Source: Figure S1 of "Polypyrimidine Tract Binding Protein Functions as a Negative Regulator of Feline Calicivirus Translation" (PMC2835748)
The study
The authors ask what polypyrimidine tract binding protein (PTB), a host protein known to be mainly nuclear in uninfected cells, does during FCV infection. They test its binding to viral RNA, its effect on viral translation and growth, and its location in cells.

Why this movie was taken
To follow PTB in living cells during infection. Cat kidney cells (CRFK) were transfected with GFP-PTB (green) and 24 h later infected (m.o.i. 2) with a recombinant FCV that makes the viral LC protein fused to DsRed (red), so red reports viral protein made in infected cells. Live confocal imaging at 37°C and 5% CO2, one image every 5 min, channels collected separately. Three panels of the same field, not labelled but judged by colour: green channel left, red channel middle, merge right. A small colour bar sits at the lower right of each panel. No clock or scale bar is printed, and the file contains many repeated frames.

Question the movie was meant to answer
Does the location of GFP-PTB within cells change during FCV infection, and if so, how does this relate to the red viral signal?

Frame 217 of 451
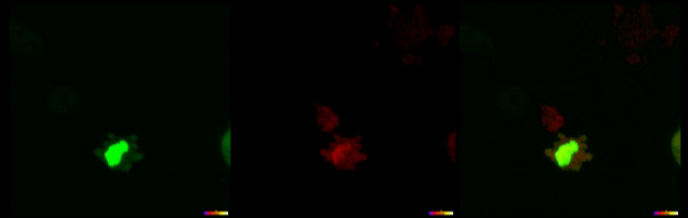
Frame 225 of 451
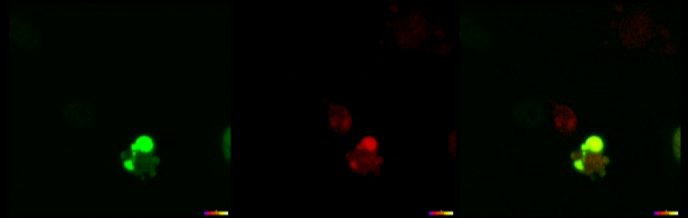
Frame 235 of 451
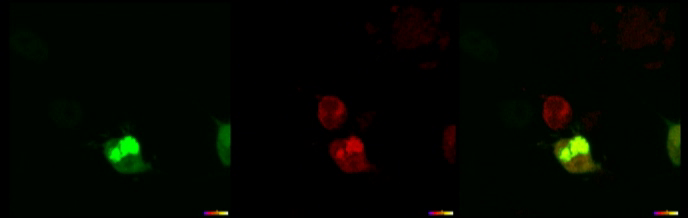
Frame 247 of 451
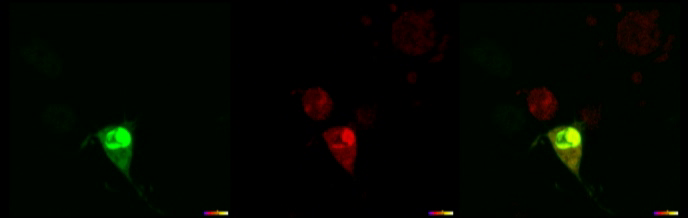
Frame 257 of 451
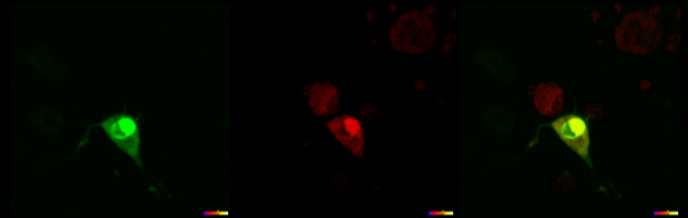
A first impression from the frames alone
Nucleus appears to split, with a sphere pushed to the cell's edge, then regathers into one body. Seen: within a few images of blebbing the nucleus becomes a smooth bright sphere at one pole, a smaller fragment and tiny beads between (225). The pieces then approach (231-235), merge (244) and lie within one rounded outline (257). Typical karyorrhexis is not expected to reverse. Inference: contracting cytoplasm may have squeezed the nucleus through a constriction into a large bleb as a herniation, with the pieces connected by thin bridges, and drawn it back when blebbing ended. In this reading the sphere is a nuclear hernia rather than an apoptotic fragment.

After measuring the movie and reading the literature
Infected cell's nucleus stretched, beaded, then drew together
In one virus-infected cat cell, as the cell rounded up and blistered, its already lobed nucleus drew out within about 20 minutes into a bright ball and a smaller piece joined by a beaded thread of the labelled protein, and the pieces came back together as the cell spread out again, without returning to an even nucleus.

No envelope, lamin, DNA or membrane marker was imaged, so whether this nucleus stayed whole cannot be settled. The event was seen once: in the only GFP cell here that can be followed through blebbing, and in neither of two cells in the second movie.

A new image comes every 2-3 frames, so the event lasts about 80 minutes. The nucleus was not smooth beforehand: it indents around frame 80 and is waisted by 87-120. At 217-219 the cell contracts and blebs, green area falling from about 2260 to 1720 and then 1640 pixels. Over the next images the bright nucleus shrinks and becomes a large ball at one pole, beads, and a smaller second body. As blebs vanish and the cell re-spreads, the second body approaches the ball, from 24-26 to 13 pixels, in green and in red. The sequence the first reader saw is real.

'Split' is too strong. At the widest point the green path between the bodies is 110 against a cytoplasm of about 40; simulated unconnected lobes give 45 and separate beads at most 82. Brighter or closer beads are not excluded, and red, which should help, shows no bridge. 'One body' is also too generous. The parts join at the saturation limit at 241-246, but a valley returns by 254 and red stays unequal for over an hour. Which structure the second peak is after 241 is uncertain. A rounded nucleus with a bright cap also appears in the second movie, where a nuclear marker shows segregation inside one outline.

The best account is mechanical: contraction stretched a lobed nucleus, which came back together when contraction ended. The timing is seen; the force, the weakening and a continuous envelope are inferred. No cytoplasmic rim was resolved around the ball and the ball is the larger part, so a hernia in a bleb is unproved. True fragmentation with later packing remains a strong rival. So does a slice effect: in-plane signal falls by a third and returns.

The paper does not discuss this in the passages read; Figure 6A shows before and after. The nearest known result is bleb-coupled nuclear budding with a thin chromatin stalk. Contractile nuclear breakage, recovery from blebbing and condensation and nuclear bleb reabsorption are also published. What is left as new is the return, in one infected cell: a modest, single-case finding.

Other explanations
1. True nuclear fragmentation, with separate pieces later packed side by side: about 27%. For: beads at 224-226; no red bridge; valley and unequal red levels after 254; green collapses by 321; FCV caspase activation from about 8 h is cited in PMC2753316. Against: green strand at 110 or more, where simulated separate beads reach at most 82.

2. Slice effect alone: a lobed nucleus tilts as the cell rounds and its connection leaves and re-enters the plane. About 10% as sole cause, likely a contributor. For: single slice, in-plane green falls by a third and returns. Against: the strand stays in plane and the distance falls smoothly in both channels.

3. PTB or chromatin segregating into bright caps inside one nucleus: about 6% for the separation, likely for the final state. For: in S2 the NLS marker forms separate bright bodies, then a sharp cap, inside one outline. Against: at 226 the space beside the strand is at cytoplasm level, about 50-65.

4. Pure artefact (saturation, blur, repeated frames): about 2%. Two bodies are also seen in red.

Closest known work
Nearest: PMC3206950 (opened). Live imaging at 3-5 min shows nuclear buds entering a large cytoplasmic bleb, joined by a thin chromatin stalk, after serum; camptothecin also raised such micronuclei in fixed cells. It cites nuclear blisters or herniation caused by HIV Vpr and reovirus sigma 1s. Same: bleb-timed extrusion with a thread, and viral precedents. Differs: small buds, DNA and lamin markers; I did not find return of the bud in the parts read. Left as new: the return, in one calicivirus-infected cell.

PMC8508646 (opened): review; contraction plus lamin weakening breaks nuclei; no rejoining in the parts read.

PMC6170572 (opened): review; blebbing and nuclear condensation reverse and apoptotic bodies fuse back after the stimulus is removed; cell pieces, not nuclear lobes.

PMC10329692 (opened): neurons recover from blebbing and nuclear condensation after ethanol removal.

PMC13761373 (opened): about half of nuclear blebs are reabsorbed before mitosis, in uninfected fibroblasts.

PMC2753316 (opened): murine norovirus, a related virus, causes blebbing and chromatin condensation; no rejoining in the parts read.

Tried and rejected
Red as an unsaturated check of the bridge: none seen above cytoplasm, which counts against it. A cytoplasmic rim round the ball: none resolved, though edge width limits the test. Component counts confused by blebs and saturation, replaced by path minima. Blur-only and separate-bead simulations: below the measured strand at the settings tried. Repeat in S2: compaction and capping, no split. A second GFP cell in S1: cut by the frame edge. My earlier statement that the boundary never vanished was wrong: it reaches the saturation limit at 241-246; and 'over two hours' of unequal levels is corrected to over one hour. Searches for reversible nuclear lobing in infected cells found nothing closer.

